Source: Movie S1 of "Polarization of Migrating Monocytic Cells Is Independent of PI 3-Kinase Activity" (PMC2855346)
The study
The authors set up THP-1 cells as a model for studying leukocyte migration. They compare a receptor the cells have naturally (CCR2, which binds the chemokine CCL2) with an introduced one, the α2A-adrenoceptor (α2AAR, which binds the agonist UK 14'304), and examine receptor distribution, receptor activation and PI 3-kinase activity.

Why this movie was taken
It is part of setting up the time-lapse assay. THP-1 cells stably expressing α2AAR tagged with YFP and CFP lie on glass coated with poly-D-lysine and Matrigel (the text also mentions wild-type cells; the caption does not). A micropipette releases agonist at constant backpressure: 100 nM CCL2 in the first part (labelled), 1 µM UK 14'304 in the second. The pipette may be moved during recording. Single grey DIC view, 20×, no fluorescence shown; one frame every 6 s. The printed clock appears to be min:s and probably restarts in the second part. No scale bar is visible in the frames supplied.

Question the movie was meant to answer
What do the cells do, in shape and position, when each agonist is released from the pipette, and does pipette position matter?

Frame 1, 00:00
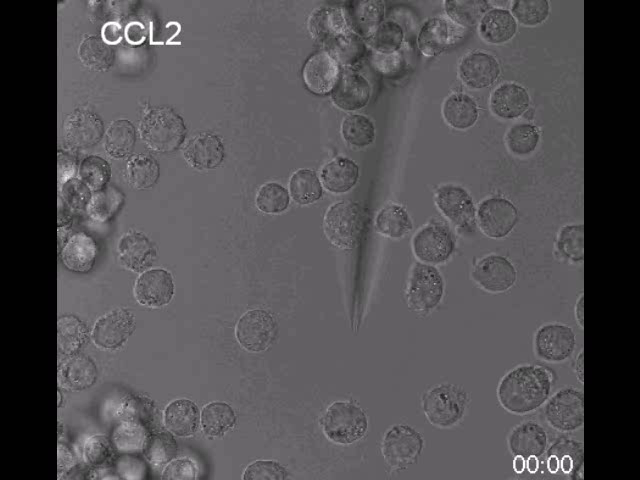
THP-1 cells are human monocytic leukaemia cells, and like the monocytes they model they can crawl toward chemokine. CCL2 binds their own CCR2, which signals mainly through Gi: monocytes treated with pertussis toxin do not polarise toward CCL2 (PMC3355119). In the usual leukocyte scheme, actin then polymerises into a protrusion where receptor signalling is strongest, and myosin contracts the rear. PI 3-kinase is active at that leading edge, but it is reported to be dispensable for migration of THP-1 cells and monocytes (PMC3355119), so it may mark the front more than drive it. The introduced α2AAR also couples to Gi, so the experiment asks whether a receptor foreign to chemotaxis can steer the same machinery. CCL2 diffusing from the pipette should be most concentrated at its tip, giving nearby cells a steeper gradient than distant ones. Poly-D-lysine and Matrigel give the cells a surface to grip.

At this moment the cells look largely unpolarised. Most are round, singly or in small groups, and some sit piled in clumps where upper cells lie out of focus and probably have little contact with the substrate. They are not entirely quiet: many have a rough, finely ruffled margin, and one in the close-up carries a small tuft of membrane, probably basal actin activity. A few near the pipette are slightly elongated, but no cell has a broad leading edge aimed at the tip. A single frame cannot show whether CCL2 has already reached them, so this serves as the starting point.

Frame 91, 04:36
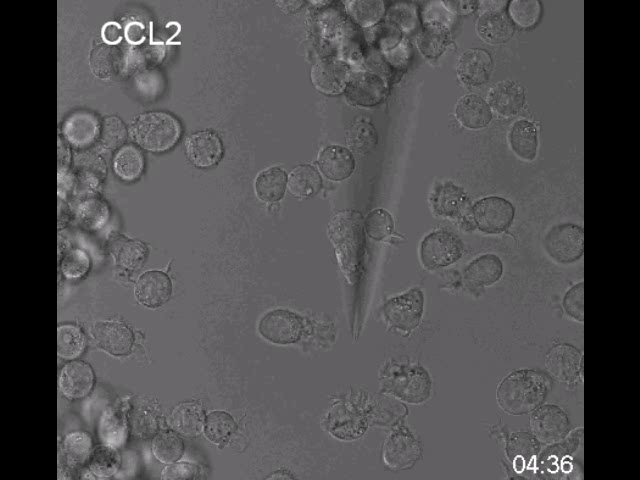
The cells near the pipette are polarising and starting to crawl toward the CCL2 source. The cell beside the tip goes first: by about 01:30 it has spiky protrusions on its tip-facing side, and by 04:36 these have become a broad ruffled front, with the body elongated behind and advanced about half a cell diameter. Cells below the tip follow between about 02:00 and 04:36, pushing ruffles up toward it, and one has moved nearly a cell diameter. A large cell lying over the shaft starts from the other side: smooth-edged until about 03:00, it then drives a thick ruffled front down toward the opening. Cells on opposite sides converge on the tip, so outflow or drift cannot easily explain this. Probably CCR2 signals most strongly on the near side, where Gi and Rac would drive actin assembly while myosin pulls the rear.

A more distant cell on the left ruffles toward the tip only from about 03:00, and many far cells stay round, consistent with a weaker or later signal there. Aim is imperfect: one cell above the tip first sprouts spikes away from it, and later a protrusion toward it, and a small cell beside the shaft still points a spike away at 04:36.

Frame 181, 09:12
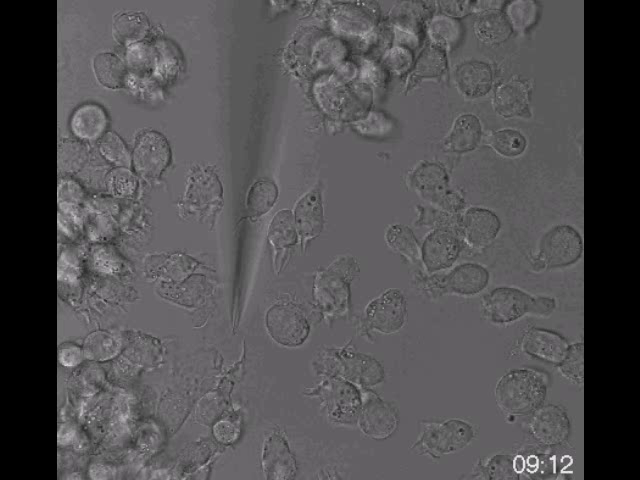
The cells are re-aiming at a relocated CCL2 source, so the pipette's position sets their direction. Between about 05:12 and 06:06 the pipette is drawn back and set down on the opposite side of the cell with the broad front. That front, now facing away, is withdrawn by about 06:54; the cell rounds up, sprouts spikes from the side nearer the pipette by 08:24, and is back to fine ruffles there by 09:12. The large cell that had been crawling down the shaft turns faster, with a ruffle on its new near side by 06:36. A round cell on the left starts ruffling at 06:06, first partly off-target, then elongates with a spiky front toward the tip by 08:24. The pair alongside the pipette also extend fronts tipward, and cells below spread, one sending a thin process almost to the tip.

Far cells now respond too: two on the right crawl toward the tip, one about a cell diameter, trailing a narrow rear. CCL2 has probably spread further. Replacing fronts within minutes suggests CCR2–Gi signalling is continually updated, relocating actin assembly; primary monocytes also reverse their axis when a CCL2 pipette is moved behind them (PMC3355119). The label disappears at about 07:40, but continued aiming suggests a gradient persists. Some cells remain round.

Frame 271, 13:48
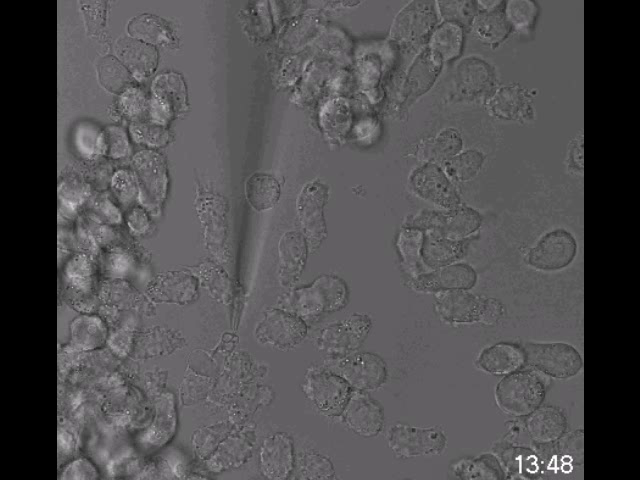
The cells first complete their convergence on the CCL2 source, then many lose their fronts. Until about 11:30, cells around the tip keep extending toward it. The upper cell of the left-hand pair stretches to the pipette shaft by about 10:20, then moves down it to reach the tip region by 11:30. The cells below push thin, ruffled sheets up to the opening, and a neighbour on the right turns spikes tipward. Even the upper-left clump sends spikes that way.

Between about 12:18 and 13:48, spikes and sheets withdraw and bodies become blunter with knobbly margins, though several stay elongated, and movement slows both near the tip and among distant cells, so a shared cause is likely. A strong candidate sits at the opening: from 12:18 the sheet that a lower cell had pushed there turns into rounded membrane lobes, which cap the tip by about 12:40 and come just clear of it by 13:48. They could have blocked CCL2 outflow and let the gradient fade. The timing fits, but outflow itself is not visible. CCR2 desensitisation is less likely, since monocytes recycle CCR2 and stay responsive while crawling (PMC3355119); general stress is also possible. The round cell over the shaft does little in this interval beyond a brief thin process toward the tip near 09:24, so responsiveness varies.

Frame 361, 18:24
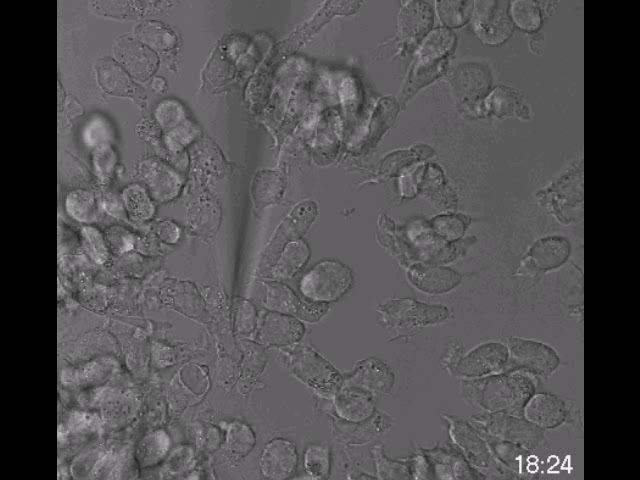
The cells rebuild their fronts and resume crawling toward the CCL2 source, so the loss of polarity near 13:48 was transient. That argues against lasting CCR2 desensitisation or damage as its cause. Recovery begins just as the membrane lobes that had capped the opening stand clear of it, which favours a brief lapse in the gradient; in other work, monocytes lost polarity after a CCL2 pipette was removed and repolarised when it was put back (PMC3355119). The cell just right of the tip spreads a thin sheet to the opening by about 14:12, ruffles and spikes return elsewhere by 14:30, and by 15:24 that cell has a tapered front at the opening. A lower cell elongates from about 16:12 and advances until its front nearly meets the cells crowded there, forming a loose queue. A shared gradient suffices to explain this, though cell-to-cell relay cannot be excluded.

Recruitment also widens: cells in the right-hand groups extend fronts tipward, and the upper clump sends down thin processes, probably as actin assembly becomes biased toward CCL2. The round cell over the shaft becomes pointed by 16:12. Aim and persistence still vary: a cell leaving the left clump reaches toward the shaft, then shortens after 16:54, while another near the tip rounds up.

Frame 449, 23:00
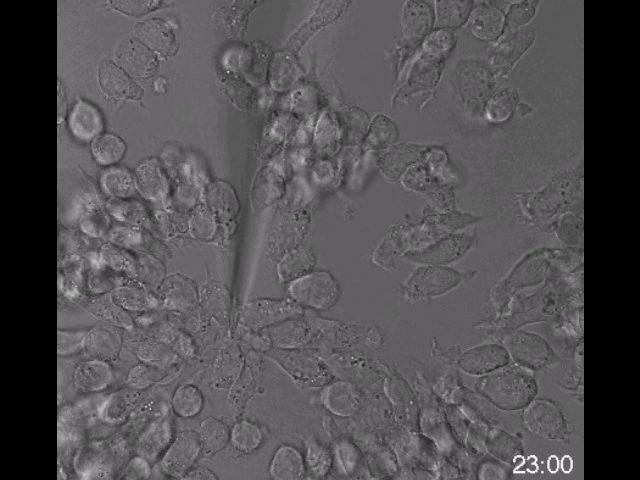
The cells are turning local reorientation into broad recruitment, with CCL2 still the likely guide. A cell that stood apart on the right at 18:24 crawls more than a cell diameter to the back of the queue, stretching from about 21:30 with its front tipward and a knob trailing. That is what you expect when actin extends the front while myosin retracts the rear, probably with Gi–PI 3-kinase signalling biased toward the source. By 23:00 elongated cells radiate from the opening, more arrive from below, and others enter at the right edge. No general loss of fronts like that near 13:48 is seen.

The left clump behaves differently. Cells along the shaft extend thin sideways processes until about 19:54, then shorten and become rounder, while cells above shift more than a cell diameter tipward and the clump compacts. Cell–cell adhesion may let crawling members pull rounder neighbours along. Response remains uneven: one upper-right cell loses its ruffled spread and rounds up.

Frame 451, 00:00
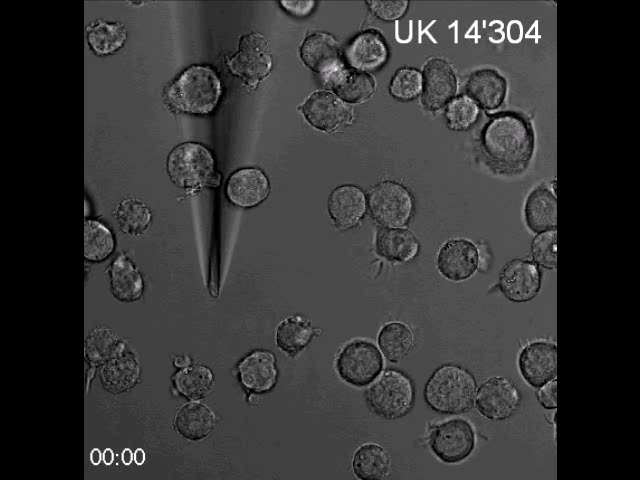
This is a fresh population of THP-1 cells in a new field, with the clock restarted, so their roundness is a new starting state and not collapse of the cells that had gathered around CCL2. The question is now whether the introduced α2AAR, activated by UK 14'304, can steer the same Gi-linked actin machinery that CCR2 probably used.

Most cells are round and unpolarised, with no broad fronts converging on the tip. Basal actin activity persists: some have fine spikes or ruffled margins, one beside the shaft carries a small lobe and tuft, and several below the tip bear knobs pointing in different directions. One frame cannot show whether agonist has arrived. UK 14'304, much smaller than CCL2, should diffuse faster, so its gradient could establish sooner.

The cells are sparser and less piled up, making individual steering easier to separate from pulling by neighbours. Without a receptor-free control here, any response would only suggest α2AAR signalling.

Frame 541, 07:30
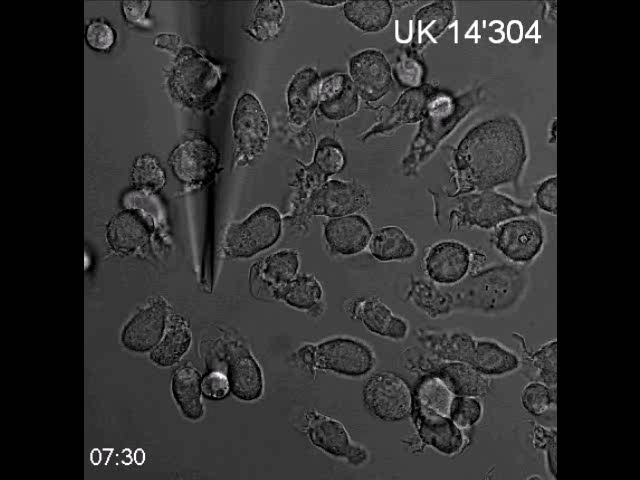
The cells are now polarising and crawling toward the UK 14'304 source, so the introduced α2AAR probably can steer the migration machinery. The response starts loosely and sharpens quickly. By 00:40 cells over much of the field bristle with spikes, and taken together these show no preference for the tip, although a cell below the tip already has most of its spikes on the near side. The bias then builds within about a minute: by 02:00 the tip-facing margin is the busier one in 13 of 17 cells compared, and by 03:50 many carry concentrated ruffles there with an elongated body behind. Cells below the tip face up, those to the right face left and upper-right ones point down toward it, so simple flow cannot explain the pattern. By 07:30 several have advanced, some trailing a rear knob.

The smooth cell beside the shaft first spreads nearly all round by 02:30, then builds a tapered front by the tip. Possibly actin assembly rises broadly before the gradient is strong enough to read, and rear contraction then helps confine it; the early spikes need not depend on Gi, since pertussis toxin-treated monocytes still make unaimed protrusions (PMC3355119).

Far cells respond sooner than with CCL2, perhaps because of faster diffusion, higher dose or receptor abundance. A few cells stay round, and one over the shaft extends spikes away from the tip.

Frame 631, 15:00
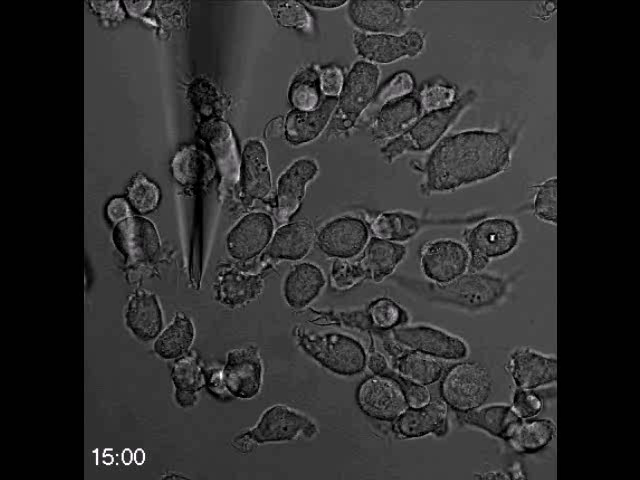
The cells turn polarity into sustained crawling toward the UK 14'304 source, so the foreign α2AAR probably keeps directional signalling going rather than just triggering shape change. One right-hand cell advances about two cell diameters, drawing its rear into a long thin tail: its front moves faster than myosin and slow adhesion release can free the back. Below it a broad flat cell hardly moves its body, while the ruffled end in front of it (its own front, or a small cell touching it) travels nearly two cell diameters past a round neighbour that stays put, which argues against passive drift. Cells beside the shaft and in the upper-right group creep tipward.

Steering can be corrected: a cell over the shaft sends a process sideways at 10:00, then by 12:30 redirects, sliding down past the round cell by 15:00. The label is gone by 12:30, yet tipward crawling continues.

Near the opening, progress stalls. A cell arriving there by about 12:30 becomes roundish and ruffled all round, and the one beside the shaft loses its tapered front, perhaps because near-saturated receptors leave little difference across the cell; crowding is another possibility. A lower cell rounds by 10:00, then repolarises with poor aim.

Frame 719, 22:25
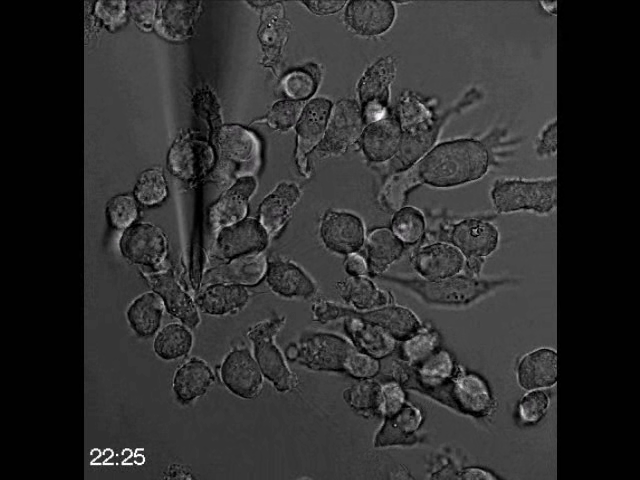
The cells complete their convergence on the UK 14'304 source, supporting α2AAR as a guidance receptor and not just a trigger of actin activity. The ruffled cell stalled near the opening re-elongates tipward by 17:30. That weakens my suggestion that near-saturated receptors stopped it. By 18:45 cells on several sides touch or nearly reach the opening, and two from the right crawl in behind tapered fronts.

Steering also recovers farther away. The poorly aimed lower cell stretches toward the tip by 17:30 and advances more than a cell diameter. The large upper-right cell builds a narrow tipward front while thin retraction fibres mark its still-attached rear. Lower-right cells line up into a loose stream, and another enters at the right edge.

Persistence varies: the long-tailed cell rounds up by 16:10, the drawn-out end in front of the flat cell shrinks to a small round bead by 21:15 while the flat body stays stretched behind it, and several below the tip end rounded. Cells crowding the opening might shield them or disturb the gradient, though spontaneous loss of polarity is equally possible.

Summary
THP-1 cells convert a chemokine difference across their bodies into crawling. In the likely mechanism, known from leukocytes, receptor-activated Gi favours actin assembly on the side facing the source while myosin retracts the rear; PI 3-kinase is active at that front but is reported dispensable for migration in THP-1 cells and monocytes (PMC3355119). Movement and shape are visible here; the signalling is not.

With CCL2, mostly round cells (00:00) built ruffled fronts toward the tip from about 01:30 and advanced by 04:36. When the pipette moved at 05:12–06:06, the nearest cell withdrew its old front by 06:54 and put spikes out on its new near side by 08:24, and others aimed at the new position. Many fronts were lost around 12:18–13:48, while membrane lobes capped the opening, then rebuilt from about 14:12–14:30, and by 23:00 elongated cells crowded around the opening and queued behind it.

With UK 14'304, a fresh population became spiky without overall aim by 00:40, was biased tipward by 02:00 and clearly polarised by about 03:50. Cells crawled, some trailing long tails, and reached the opening by 18:45. At 22:25 some still advanced while others had rounded up.

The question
The movie answers it partly. Both agonist releases were followed by polarisation and crawling toward the tip from several directions (CCL2: 00:00 to 23:00; UK 14'304: 00:00 to 22:25), which simple flow or drift explains poorly. Position clearly matters for CCL2: fronts faced the first tip position at 04:36 and the new one by 09:12. For UK 14'304, I saw no comparable relocation, so dependence on position rests on convergence alone. Responses were uneven, with some cells round or poorly aimed. Without vehicle, antagonist or receptor-free controls, the movie cannot prove that CCR2 or α2AAR mediates the response, nor show PI 3-kinase activity. In primary monocytes on the same coating, medium alone did not polarise the cells and a CCR2 antagonist blocked migration toward CCL2 (PMC3355119), which supports CCR2 here but says nothing about α2AAR.

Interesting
Many cells lost their fronts together at 12:18–13:48 in CCL2, then recovered. Near and distant cells changed together, and rounded lobes of cell membrane covered the pipette opening over the same minutes and stood clear as recovery began, so a cell-made blockage of the source seems likelier than desensitisation; my confidence is moderate, because outflow is not visible and the lobes could be another result of the same disturbance. Fluorescent tracer in the pipette would separate failed delivery from a cellular pause.

With UK 14'304, spikes appeared without overall aim before fronts became directional within about a minute. Actin assembly may rise globally before the gradient is readable, or the first spikes may be Gi-independent, as in toxin-treated monocytes (PMC3355119). The sequence is clear for the group but not for every cell, and its cause is uncertain. Imaging actin during uniform and graded agonist, with and without pertussis toxin or myosin inhibition, would test this.

Cells formed queues or streams in both parts (23:00; 22:25), and the left CCL2 clump compacted while moving tipward. Relay signals or adhesive pulling might help recruit cells, but a shared gradient suffices, so my confidence is low. Mixing receptor-negative labelled cells among responders, with adhesion or secreted signals blocked, would test whether neighbours guide or drag them.

